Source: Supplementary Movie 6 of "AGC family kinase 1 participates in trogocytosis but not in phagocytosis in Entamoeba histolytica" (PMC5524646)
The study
The authors ask which signalling proteins act in the different ways this parasitic amoeba takes up material: fluid uptake, ingestion of red blood cells, ingestion of whole dead cells (phagocytosis), and nibbling of fragments from live cells (trogocytosis). They study two related kinases, EhAGCK1 and EhAGCK2, by gene silencing, uptake assays and live imaging.

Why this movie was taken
It is one of a set filming each GFP-tagged kinase with different targets. Here living E. histolytica trophozoites express EhAGCK1 with GFP at its N terminus (green shows where the kinase is). They are mixed with CHO cells killed beforehand and labelled with a dye (shown red; probably CellTracker orange). Single panel, confocal microscope, 63x objective, 35 °C. The printed clock runs from 0.000 to 1.456 s over 15 frames, about 0.1 s apart. The scale bar is unlabelled; the related figure panel gives 5 µm, but it is not certain that this applies to the movie.

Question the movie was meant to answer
Where is GFP-EhAGCK1 in the amoeba while it meets and takes up dead cells, and does its distribution change?

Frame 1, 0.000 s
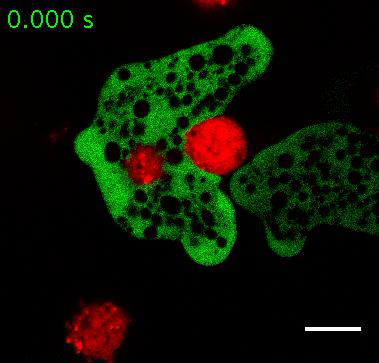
An *Entamoeba histolytica* trophozoite feeds by binding a target, largely through its Gal/GalNAc lectin in earlier work, then using actin to raise a membrane cup that closes into a phagosome. AGC kinases act in many cells downstream of membrane phosphoinositides, so EhAGCK1 could be recruited to the feeding membrane. GFP-EhAGCK1 tests this with CHO cells that are already dead, which amoebae tend to swallow whole; live cells are more often nibbled.

Here the brighter amoeba presses against a rounded dead cell that sits in a concavity between two broad lobes. This could be an early or stalled phagocytic cup, but the outer side of the target is uncovered in this plane, and one frame cannot show whether the lobes are advancing. A smaller, granular patch of CHO dye lies within the amoeba's outline, probably earlier prey in a phagosome, although a cell above or below the plane is possible.

EhAGCK1 fills the cytosol and is excluded from the many vacuoles. It looks strongest in vacuole-free lobes and margins, probably because organelles displace less cytosol there. No distinct rim of kinase marks the contact or surrounds the inner patch. A neighbouring amoeba has the same diffuse pattern but is dimmer, probably from lower expression.

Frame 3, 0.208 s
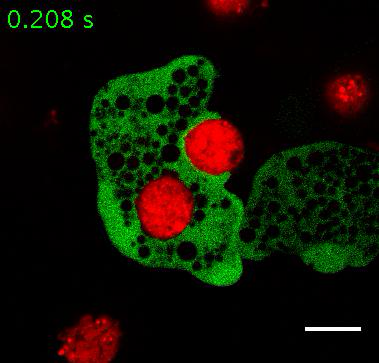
The amoeba remodels its body while holding the outer target in place. The upper lobe shortens, the small side bulge disappears, and vacuole-free cytosol fills the lower margin, as expected if actomyosin contraction drives cytoplasm into bleb-like lobes, the usual way this species moves. Displacements this large would be extraordinarily fast for an amoeba, so the printed clock may understate the real interval.

From 0.104 s a whole, smooth dead cell lies deep in the body with cytosol and vacuoles all around it, strong evidence for a completed phagosome. Its sudden appearance is probably cytoplasmic flow carrying it into the focal plane, not growth or new uptake. A separate, faint dye patch is visible elsewhere in the body at the same moment and then disappears; either it or the smooth cell could be the earlier granular patch, so the amoeba probably holds at least two pieces of older prey.

At the outer target, short pointed lips of cytosol now hug both flanks, making a shallow cup more likely, although the far side stays bare. EhAGCK1 fills these lips, but no brighter than other vacuole-free cytosol, and forms no ring around the phagosome.

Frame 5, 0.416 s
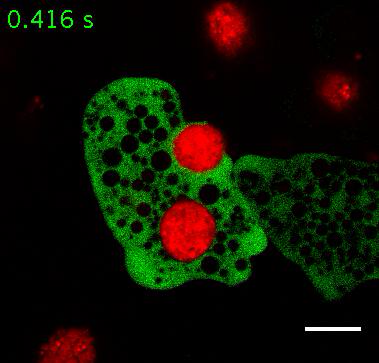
The amoeba shifts its grip on the outer target from one side to the other while its body pushes the opposite way. The lower lip, a stub before, has thickened and moved up the target's flank toward its outer side, while the upper lip thins to a faint sheet over the top. This asymmetric change supports an active cup, with the lower lip probably driven by actin, although the neighbour now pressing on that side could also mould it. The target's profile is smaller, through squeezing or a different focal level, and its outer face remains bare.

The upper lobe rounds up and draws back, perhaps taking cytosol out of the upper lip. At the opposite end, vacuole-free lobes swell in turn: one forms on the far flank while vacuoles flow into the older one, as in bleb-driven movement. The phagosome travels that way too, unchanged in size, confirming that it is inside.

EhAGCK1 is bright in the lower lip, but equally so in lobes touching no prey, so this looks like vacuole-free cytosol rather than recruitment. The phagosome still lacks a kinase ring.

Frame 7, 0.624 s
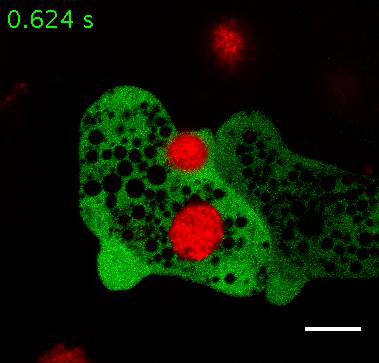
The lower lip has swept around the outer side of the dead cell while the upper lip has gone. The lower lip covers that flank by 0.520 s, most of the climb falling within one frame interval, and ends in a rounded tip near the top. The faint sheet that crossed the top fades, so the cup's opening has turned from the outer side to the top as well as narrowed. Actin-driven extension is the likely engine, but the neighbour has raised its own lobe against the lip and could be supporting it. Focus also matters: the target's profile shrinks by nearly a fifth and its edge blurs, so this plane may cut nearer one end of the target, where a cup can look more complete. Closure is not shown.

Meanwhile, vacuole-free bulges come and go on the far side: one swells on the flank, then vacuoles move in as a rounder one balloons below it, consistent with repeated blebbing. The phagosome stays intact.

EhAGCK1 is brightest in that prey-free bleb, outshining the advancing lip, and no distinct ring marks cup or phagosome. That argues against strong recruitment here, though not against a small membrane-bound pool.

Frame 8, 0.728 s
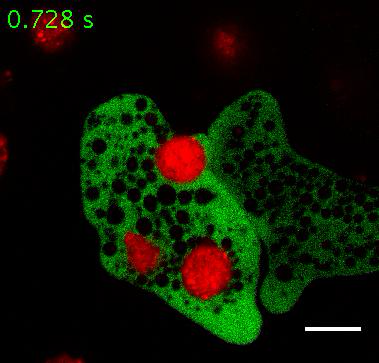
The amoeba now pushes in a new direction. The prey-free bleb on its far flank has been absorbed and filled with vacuoles, while a broad vacuole-free lobe extends at the opposite lower corner. The phagosome and surrounding vacuoles shift toward that lobe, probably as contraction elsewhere drives cytoplasm into it.

A second, dimmer and angular piece of CHO material appears near the absorbed bleb. Cytosol and vacuoles surround it, so it is probably older prey in a phagosome carried into focus, deformed by crowding or partly broken down. A dark crescent beside the round prey suggests fluid-filled space within its phagosome, or an adjoining vacuole.

The outer target sits slightly deeper, but its top remains bare and the lip has not clearly advanced. Its profile has widened again, so the earlier narrowing was reversible, focal or elastic, not lasting constriction.

EhAGCK1 is bright in the new lobe and the adjoining vacuole-free margin, without a distinct ring at either internal prey or the cup, again favouring a cytosolic pool.

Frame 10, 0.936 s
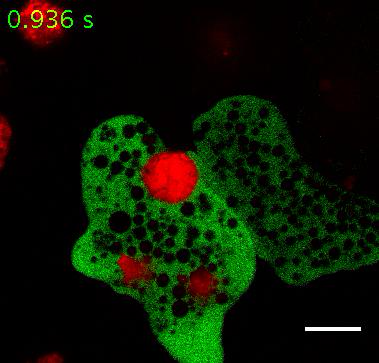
The amoeba drags its prey along as it crawls in a new direction. The earlier lower-corner lobe shrinks back while a fresh bulge forms beside it, then grows into a long, vacuole-free extension leaving the field. A second bleb balloons on the far flank, and a few small vacuoles enter it. This switching suggests contraction pushes cytoplasm through successive weak points in the cortex.

The upper lobe and outer target follow the body, so the prey is firmly held. Its top still looks bare, with no clear lip advance; the neighbour's close contact blurs that edge.

The round internal prey steadily narrows and dims, probably as flow carries the phagosome out of focus; digestion would be far slower. The angular prey also changes outline. Faint dye in nearby vacuoles could be prey fragments or out-of-focus light.

EhAGCK1 floods both new lobes and the vacuole-free margin, with no distinct ring at the cup or phagosomes, so its pattern still follows accessible cytosol.

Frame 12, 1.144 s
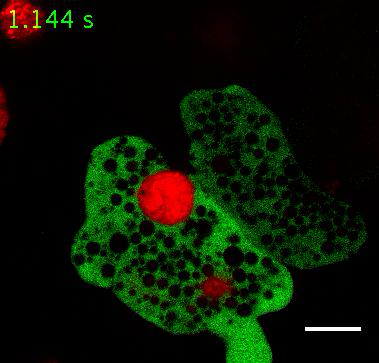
The amoeba keeps crawling by abandoning one lobe and filling another. Its long leading extension shrinks to a blunt point while a clear bulge swells on the flank below the neighbour; vacuoles then move into that bulge as a narrower, vacuole-free extension shoots out beside it. Vacuoles also fill the older opposite bleb. Pressure-driven cytoplasmic flow probably reaches each new bleb first, with organelles following.

The outer prey is carried along in its cup, and the side that closes over it appears to change. Cytosol of the upper lobe creeps onto the top from one side, while on the other flank the bright lip no longer reaches as high and dimmer cytosol, probably the neighbour's, borders the upper part. Part of the top is still bare. The lower lip may have receded, or the earlier plane, which cut the target at a narrower level, may have exaggerated its reach.

The angular internal prey fades to faint specks, while the round one dims and then partly recovers, favouring movement through focus over digestion.

EhAGCK1 stays bright in the flank bulge, the new extension and the vacuole-free strip behind the cup, without a prey-specific ring.

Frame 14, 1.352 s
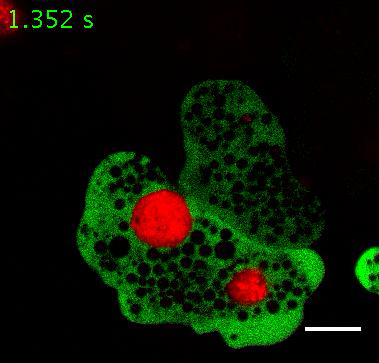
The amoeba is closing over its prey from the upper-lobe side while redirecting its pressure-driven lobes. Cytosol of that lobe extends further over the outer dead cell, and a thin band borders its formerly bare top, reaching almost to the neighbour. The prey's profile is now as wide as when the movie began, with far less of it uncovered, so this gain is hard to explain by focal level alone and supports engulfment, probably by actin-driven lip advance. But the dimmer neighbour covers part of the other flank, so I cannot say the cup has sealed.

The long extension first pinches to a narrow neck at its base, then gives way to a broad, vacuole-free lobe at the lower margin. Meanwhile, the flank bulge lengthens and rounds up as vacuoles enter its base.

The round internal prey regains a sharp, granular, strong dye signal, though at a smaller profile than before. That favours its earlier dimming being movement through focus rather than digestion.

EhAGCK1 is brightest in the two clear lobes touching no prey. Neither the thin cytosol over the target nor the phagosome edge shows a distinct kinase-enriched rim.

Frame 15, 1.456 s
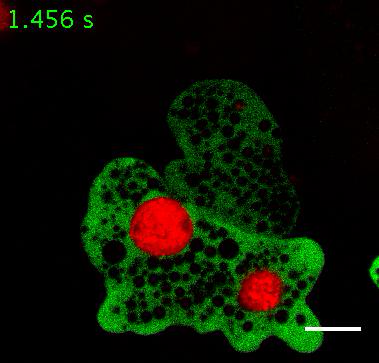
The amoeba splits its push among several lobes while keeping hold of both prey. The broad lower lobe divides into two blunt protrusions with a notch between them, and another vacuole-free lobe swells at the opposite lower corner. Cortical contraction probably keeps redirecting cytoplasm, so no single front dominates. The round phagosome shifts toward the divided lobe and stays intact.

The outer dead cell sits slightly deeper as the upper lobe settles beside it, and cytosol now appears to border it nearly all round. However, the neighbour pushes a small lobe into the gap above the prey while its far edge pulls back, so part of that border may be the neighbour's. Engulfment looks close to complete in this plane, but sealing is not shown.

EhAGCK1 is again brightest in the prey-free lobes, with no distinct ring at cup or phagosome. Across the movie, it behaves mainly as a cytosolic pool with no visible recruitment to dead prey, although brief or weak membrane binding could be missed.

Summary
An *E. histolytica* trophozoite swallows dead cells by raising an actin-driven cup around them, while in earlier work contraction of the cortex drives movement by bleb-like lobes. Here one amoeba appeared to do both. At 0.000–0.208 s it held a dead CHO cell in a shallow cup with more than a third of its outline bare. A lower lip swept up the outer flank, mostly between 0.416 and 0.520 s, while the upper lip thinned and withdrew, so the opening turned to the top. The lower lip then no longer reached as high, but the upper lobe crept over from the other side by 1.144 s. By 1.352–1.456 s cytosol bordered the prey nearly all round, some perhaps the neighbour's. The prey's profile was then as wide as at the start, so the gain is not just focal. Sealing was not shown. Meanwhile, vacuole-free lobes formed, filled with vacuoles and were replaced, and the body crawled away carrying its prey. A round dead cell was already inside from 0.104 s, and an angular piece appeared at 0.728 s; both faded, and the round one largely recovered, as focus changed. Read literally, the clock has the prey carried about 6 µm/s even on a 5 µm bar, some twenty times the 0.27 µm/s reported for GFP-expressing amoebae [PMC9122207], so it probably understates elapsed time.

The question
GFP-EhAGCK1 stays throughout the cytosol, excluded from vacuoles, and its distribution does not visibly change toward prey. The advancing lip at 0.416–0.624 s is bright, but prey-free lobes are as bright or brighter at 0.416, 0.624, 1.144 and 1.456 s, and the round phagosome has no kinase ring. Recruitment of the kind seen in companion movies would have been visible: GFP-EhAGCK2 outlines a dead-cell cup at about three times the adjacent cytosol, and EhAGCK1 itself lines tunnels into live cells as bright bands. This argues against strong, lasting recruitment here and fits reports that EhAGCK1 acts in trogocytosis and not phagocytosis [PMC8616307]. The answer is partial: the internal prey's uptake was not filmed, closure was not seen, and the movie has no membrane or free-GFP control. Lobes are about 1.2–1.3 times brighter than vacuole-free cytosol deeper in the body. Small hidden organelles could explain that, but mild pseudopod enrichment is possible. Weak, brief or out-of-plane recruitment, and any role for kinase activity, remain open.

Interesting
1. Closure seems to change sides: the lower lip leads first, then the upper lobe, while the amoeba keeps crawling. Lobes used for movement may also be used for feeding, or the neighbour may block one lip. Confidence is low to moderate, because focus shifts and the neighbour's overlap could mimic part of this. Fast volumetric imaging with actin and membrane markers, comparing isolated and touching amoebae, would test it.

2. Fresh lobes exclude vacuoles, which enter later (0.936–1.144 s). A residual cortical actin mesh may sieve organelles, or fluid may simply outrun them. The pattern is fairly certain, the mechanism is not. Imaging actin and vacuoles together with and without myosin inhibition would help.

3. Faint dye lies in scattered small vacuoles, most clearly at 1.040–1.144 s beside prey leaving focus, and a distinct spot shows in the neighbour at 1.352–1.456 s. Phagosomes may shed prey fragments, or amoebae may drink leaked dye. Confidence is low: much of it could be out-of-focus light. The companion movie of amoebae without prey lacks comparable spots, which argues against autofluorescence if settings matched. Amoebae given only medium from dyed prey, and tracking of dye leaving a single phagosome, would separate these.

